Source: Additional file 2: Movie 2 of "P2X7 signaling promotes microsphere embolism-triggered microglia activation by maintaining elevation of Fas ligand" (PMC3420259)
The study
The authors study microglia, the purinergic receptor P2X7 and Fas ligand (FasL) in brain injury caused by microsphere blockage of small vessels, using rats, mice and cultured microglia.

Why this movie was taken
It is one of three chemotaxis recordings of primary microglia cultured from the cerebral cortex of 1-day-old mice. Here the cells come from P2X7 knockout mice; the companion movies show wild-type cells and wild-type cells preincubated with a FasL-blocking antibody. A micropipette tip placed at the centre of the imaging field slowly releases ATPγS (1 mM), an ATP analogue, to make a gradient. Single greyscale transmitted-light panel (the methods say phase-contrast time-lapse, 20x air objective); no fluorescent marker. The recording is stated to cover 30 min; the file has 44 frames, and the frame interval is not stated. No clock, label or scale bar is visible in the frames supplied. The genotype comes from the caption and file number only.

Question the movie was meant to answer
How do microglia lacking P2X7 behave, in position and shape, when exposed to an ATPγS gradient from a pipette?

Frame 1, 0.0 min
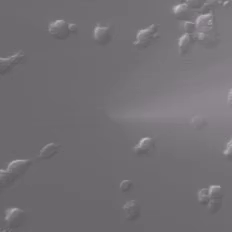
These are primary microglia, the brain's resident immune cells, taken from newborn P2X7-knockout mouse cortex and settled on a culture surface. Injured tissue leaks ATP, and microglia read it through several purinergic receptors. In other work, Gi-coupled P2Y12 supports membrane ruffling and chemotaxis, but it is activated mainly by ADP made as ATP is broken down [PMC7840491]; P2X7, a cation channel that needs high ATP, admits calcium, lets potassium out and promotes the release of inflammatory signals. ATPγS resists hydrolysis, so it should hold a steadier gradient than ATP but may engage P2Y12 less. Because these cells should lack P2X7 but probably keep other nucleotide receptors, the experiment asks whether sensing without P2X7 still makes them move or change shape; the FasL-blocking companion movie suggests FasL is being tested as a partner in that response.

At the start, the microglia are scattered around the pipette, whose out-of-focus shaft ends near the centre, and none is gathered at the tip. Most are compact and rounded, singly or in small clusters. Several have uneven, ruffle-like margins, and a few are elongated; one oval cell appears joined to a larger tapered neighbour by a thin strand, perhaps a process or a tether. These shapes suggest a mixed starting population without shared orientation toward the tip. One frame cannot show motility, or whether the gradient has already formed.

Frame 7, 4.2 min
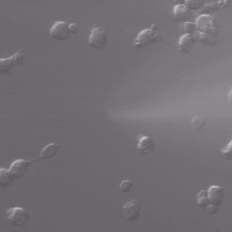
The P2X7-knockout microglia are remodelling their edges without travelling toward the ATPγS source. The cell just below the pipette draws in its side lobe and becomes nearly round by about 2 min, then shows a small protrusion on its tip-facing side by 4.2 min. One brief extension is not yet chemotaxis. The cell above the pipette keeps reshaping its ruffles, mostly on the side away from the tip, and its body shifts only slightly. Actin assembly and contraction are therefore probably still active, but are not consistently aligned with the gradient.

The tapered cell looks round by 4.2 min, with a straight, thin strand now clear between it and its oval neighbour. This supports a real connection, perhaps a retraction tether or a bridge left from division. How much of the rounding, here and in the clusters, is real is uncertain, because fine detail is smeared until about 3 min. Absent P2X7 signalling could explain the weak directionality, as could a slow-forming gradient; this interval cannot separate them.

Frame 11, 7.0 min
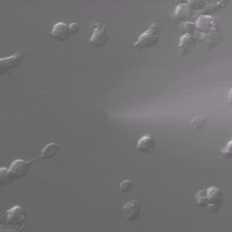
The P2X7-knockout microglia keep extending and withdrawing membrane, but no cell body makes clear progress toward the ATPγS source. The cell just below the pipette loses its small tip-facing protrusion by about 5.6 min and stays round, so that extension was not the start of migration. Of the two single cells above the pipette, the one nearer the cluster stretches into a spindle, with one end pointing roughly toward the source and the other away; its counterpart renews a ruffled fringe on its far side.

A thin, ruffled sheet also appears beside the cell at the lower left, away from the tip. It may be that cell's lamella or a neighbour entering the field. The actin machinery is therefore probably working, while polarity is unstable or unrelated to the gradient. This fits poor directional control without P2X7, but spontaneous ruffling or a weak gradient could look the same. The strand joining the two cells persists unchanged, evidence of a stable attachment.

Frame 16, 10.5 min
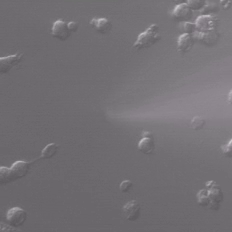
The P2X7-knockout microglia can still move their bodies, but the clearest displacement so far is away from the ATPγS source. The ruffled single cell above the pipette pushes out an irregular, branched protrusion on its far side by about 8.4 min. Its body then rounds and, mostly after 9.8 min, shifts toward that side by roughly half a cell width or more as the protrusion shortens. Protrusion followed by contraction, perhaps with release of weak rear adhesion, would explain this abrupt step.

The cell just below the pipette sends out another tip-facing lobe by 7.7 min. This one lasts to 10.5 min, yet the body does not follow, so some gradient sensing may remain, perhaps through P2Y12, without productive traction. The lower-right cluster also becomes lumpier and raises a ruffled projection late on.

The sheet at the lower left withdraws from its round neighbour, leaving a separate patch, so it was more likely another cell. The spindle cell and strand largely hold.

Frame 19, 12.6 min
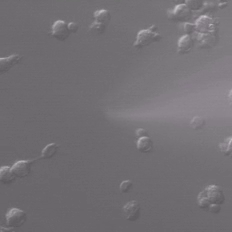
The P2X7-knockout microglia are moving and repolarising, but still not converging on the ATPγS source. The ruffled single cell above the pipette takes another step away, mostly by 11.2 min. A thin arc of membrane then appears on its tip-facing side and thickens into a ruffled lobe by 12.6 min. This could be a trailing edge still stuck to the surface or a new protrusion after a polarity switch; whether the body follows will help decide.

The cell just below the pipette keeps its tip-facing lobe, which becomes rounder, more separate and better aligned with the tip. A brief side spike fades, and the body shifts only slightly. At the right edge, below the shaft, a partly visible cell broadens its front into a rounded lobe, roughly facing the tip, from about 11.2 min. These lobes fit residual nucleotide sensing without effective traction, although membrane blebbing or unguided spreading could look similar.

The lower-right cluster pulls in its projection and rounds into distinct lobes, probably by cortical contraction. The spindle cell broadens and splits its far end into two protrusions, so its elongated axis was temporary.

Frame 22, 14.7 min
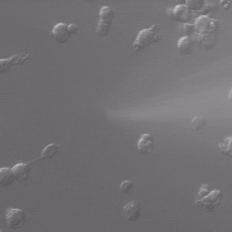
The P2X7-knockout microglia continue to protrude vigorously, but this still does not become travel toward the ATPγS source. The cell just below the pipette draws its tip-facing lobe back against its body by 14.7 min, while the body stays almost in place. The lobe therefore gave no useful traction, and its reincorporation makes a detached fragment less likely, though it may simply come to overlap the cell.

The ruffled cell above the pipette moves slightly farther away. Its tip-facing lobe first shrinks, then lengthens into a folded, ruffled extension, so it is probably active membrane and not just a stuck rear. Its neighbour, the former spindle, pulls in its paired far-side protrusions.

The cell at the left edge steadily extends a finger-like, ruffled front into the field, angled away from the tip. The lower-right cluster rearranges abruptly: one member flattens beside a deep cleft, and between 14.0 and 14.7 min its neighbour is displaced by more than half its own width. That shift is mostly across the direction to the tip, so the flattening cell may have pushed it or pulled free of it. Actin remodelling is probably intact; shared directionality is what remains absent.

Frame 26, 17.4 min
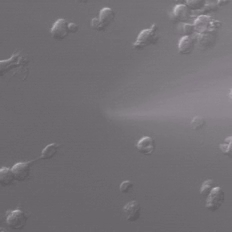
The P2X7-knockout microglia are redirecting and withdrawing protrusions, and still no cell body advances on the ATPγS source. The cell just below the pipette absorbs its tip-facing lobe and is nearly round by 17.4 min. This completes a second extend-and-retract cycle without traction, and makes a detached fragment unlikely.

The ruffled cell above the pipette swings its tip-facing extension sideways, ending as a rounded side lobe while its body stays almost put. Its earlier orientation toward the source was therefore transient. The left-edge cell shortens its finger-like front and, from about 16.7 min, spreads a thin sheet on the side nearer the pipette. This could be weak residual sensing, perhaps through P2Y12, or simply random lamella turnover.

The lower-right cluster now reads as a pair: its small third lobe is no longer distinct, having probably come to lie under the flattened member or merged with it. The flattened member draws in its side spike, pivots its long axis and opens a gap from its neighbour, probably by contraction and loss of cell-cell adhesion. Motility persists, but without a shared direction.

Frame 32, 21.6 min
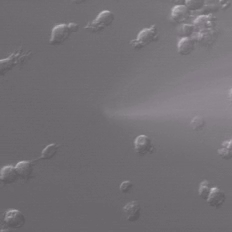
The P2X7-knockout microglia make small body movements in different directions, and none reaches the ATPγS source. The cell just below the pipette edges slightly tipward by about 18 min but gains little more, while brief ruffles come and go mainly on its far side. That small step could be weak residual sensing or chance.

The left-edge cell loses the sheet nearer the pipette and renews its spiky front, which weakens my earlier suggestion of sensing there. Above the pipette, the ruffled cell stretches its side lobe into a long, sideways-pointing extension, and the former spindle keeps ruffles at both ends. The round cell beyond them, with a small attached partner and quiet until now, stretches out a lobe on the half of its margin nearer the tip, though angled away from it, and becomes elongated by 21.6 min.

The joined round cells step late toward their oval partner, shortening the strand; the front one first puts out a ruffle on its flank, from about 20.2 min. Active crawling, tension or cell-cell adhesion could explain this, and the direction is also roughly tipward. The lower-left cell throws out a thin curved sheet at 18.8 min and withdraws it, with little net movement. In the lower-right pair, one member bulges and then rounds up by 21.6 min as their contact narrows, probably through cortical contraction.

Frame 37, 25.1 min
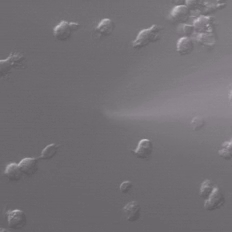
The P2X7-knockout microglia now make two small body movements roughly toward the ATPγS source, but the response is still not shared. The ruffled cell above the pipette steadily withdraws its long side extension and rounds up, while its body shifts about half a cell width tipward. Contraction against an adhesive extension could pull it that way, so this need not be gradient sensing, and it reverses part of the cell's earlier retreat.

The joined round cells keep advancing toward their stationary oval partner, shortening the strand further. That favours sustained traction over a single late jump, although tension along the strand and attraction to the source point much the same way.

The cell just below the pipette slips slightly away from the tip and grows a small side spike, giving back its earlier tipward gain. The round cell with the small partner withdraws its new lobe and rounds again, so that protrusion also brought no advance. The left-edge cell shortens its spiky front into a compact fan, the former spindle elongates again, and the rounded lower-right cell stretches out a lobe away from the source. Protrusion and contraction continue, with no common polarity.

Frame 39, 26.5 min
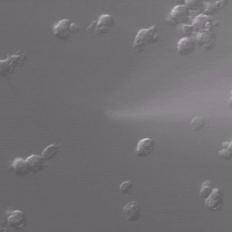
The joined round microglia have now pulled up against their oval partner. Both bodies advance together by nearly half a cell width while the oval cell stays put, and the strand shortens until only a narrow junction remains. Fine spikes at their rear, clear at 25.8 min, are probably retraction fibres, which would fit bodies hauled forward off adhesions. Contraction along the strand, anchored by the stationary partner, could do this. So could active crawling along it, since the front cell carries fine ruffles on its flank as it moves; the movie does not report tension, and the direction is also roughly tipward.

The ruffled cell above the pipette gives back part of its recent tipward shift and sends a new ruffled extension sideways, so that approach was not sustained. The cell just below the pipette absorbs its side spike and rounds up with only a slight tipward shift. The former spindle broadens again, and the lower-right cell draws in its lobe. These P2X7-knockout microglia therefore remain contractile and protrusive, still without shared polarity toward the source.

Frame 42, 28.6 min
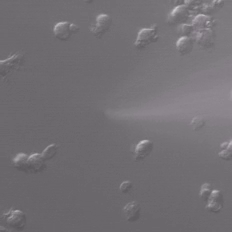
The joined round microglia stall once they reach their oval partner. Both bodies settle only slightly closer, the oval cell still stays put, and the rear spikes shorten, as expected if the last trailing adhesions let go. Stopping at contact favours a movement guided by the strand or by cell-cell adhesion over attraction to ATPγS, since the source still lies well beyond them, although the oval cell could simply be blocking their path.

The ruffled cell above the pipette makes an abrupt excursion. By 27.2 min its body has swung most of a cell width sideways, over to the side of its extension, leaving ruffled membrane behind on its tip-facing side. It stays there at 27.9 min, then swings back almost to where it began by 28.6 min. Contraction against patches of adhesion that hold and then slip could produce this to-and-fro, which gains nothing toward the source.

The cell just below the pipette puts out a ruffle on its far side and slips back a little. In the lower-right pair, the larger member narrows at its waist into two lobes, probably by cortical contraction, while the former spindle becomes more compact. Late in the recording, these P2X7-knockout cells still remodel actively, without gathering at the source.

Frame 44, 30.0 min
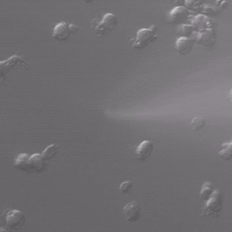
The P2X7-knockout microglia end the recording still remodelling their edges, with none gathered at the ATPγS source. The ruffled cell above the pipette keeps its extension spread nearly in place while its body slides about half a cell width sideways, slightly away from the tip. The extension therefore trails the body, perhaps as a still-adherent rear, and is not a productive leading edge.

The cell just below the pipette sends out a brief side spike, then absorbs its far-side ruffle and becomes a smooth oval without advancing. The left-edge cell arches its front partly toward the tip, and the former spindle enlarges a roughly tipward ruffle, but the lower-right cell spreads a ruffled fringe away from the source. The joined cells remain stalled against their partner.

Actin turnover and contraction therefore probably persist without sustained directional traction. That fits a role for P2X7 in chemotaxis. In the companion wild-type movie several cells do close in on the tip, so the method can attract microglia, but a separate dish cannot exclude a weaker gradient or poorer adhesion here.

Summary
Microglia normally read leaked nucleotides through purinergic receptors, then convert that signal into actin protrusion, adhesion and contraction. These cells, reported to lack P2X7, kept remodelling for 30 min without gathering at the ATPγS source. The cell just below the pipette held a tip-facing lobe from about 7.7 min, absorbed it by 17.4 min, and ended a smooth oval slightly farther from the tip. The ruffled cell above stepped away at about 10–12 min, came partly back by 25.1 min, lurched sideways and back between 26.5 and 28.6 min, and ended more than half a cell width farther from the tip than it began. The left-edge cell kept renewing its front without entering the field.

The largest advance was by the joined round cells, which moved about one cell diameter between roughly 21 and 28 min, shortening their strand to a stationary oval partner and stopping at contact. Protrusion and contraction therefore probably work, but polarity was brief and rarely produced directed travel.

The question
Microglia reported to lack P2X7 stayed scattered around the ATPγS pipette, mostly compact or rounded, with short-lived ruffles, lobes and spindles pointing in different directions. Comparing 0.0 with 30.0 min shows no gathering at the tip; 10.5 and 17.4 min show a tip-facing lobe lost without advance, and 25.1–30.0 min shows the joined cells' roughly tipward move, which the strand could explain as well.

In the wild-type companion movie about five cells move toward the tip and several end beside it, so the contrast is clear. In the FasL-antibody movie the wild-type cells stay nearly in place. The comparison fits a need for P2X7, but it is one field each. The wild-type cells are also spread and elongated from the first frame, whereas most knockout cells are round, so poorer adhesion or a weaker gradient could contribute. The knockout movie says nothing direct about FasL.

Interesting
First, the strand between the joined cells and their oval partner may carry contractile force or serve as a track. It persisted for about 20 min, then shortened as the cells closed, while the front cell also ruffled. I am fairly confident of the connection, less so of active pulling. Laser cutting, myosin II inhibition and actin or tubulin labelling would test this; a division history would show whether it is a leftover bridge.

Second, protrusion seems uncoupled from traction. The cell below the pipette repeatedly extended toward the tip without following, and a cell at the right edge opened a roughly tip-facing lobe from about 11.2 min without crossing toward it. Residual sensing with weak adhesion is possible, but confidence is low, since random blebbing would look similar. P2Y12 is one candidate, although it responds mainly to ADP [PMC7840491] and ATPγS resists breakdown. P2Y12 blockade, a vehicle pipette, and imaging of actin and adhesions would separate these.

Third, several round cells, including two below the tip and one under the shaft, hardly changed throughout while others ruffled. I am confident of the difference, not its cause: they may be dying, poorly attached, another cell type or quiescent. Viability dye and Iba1 staining after recording would tell.

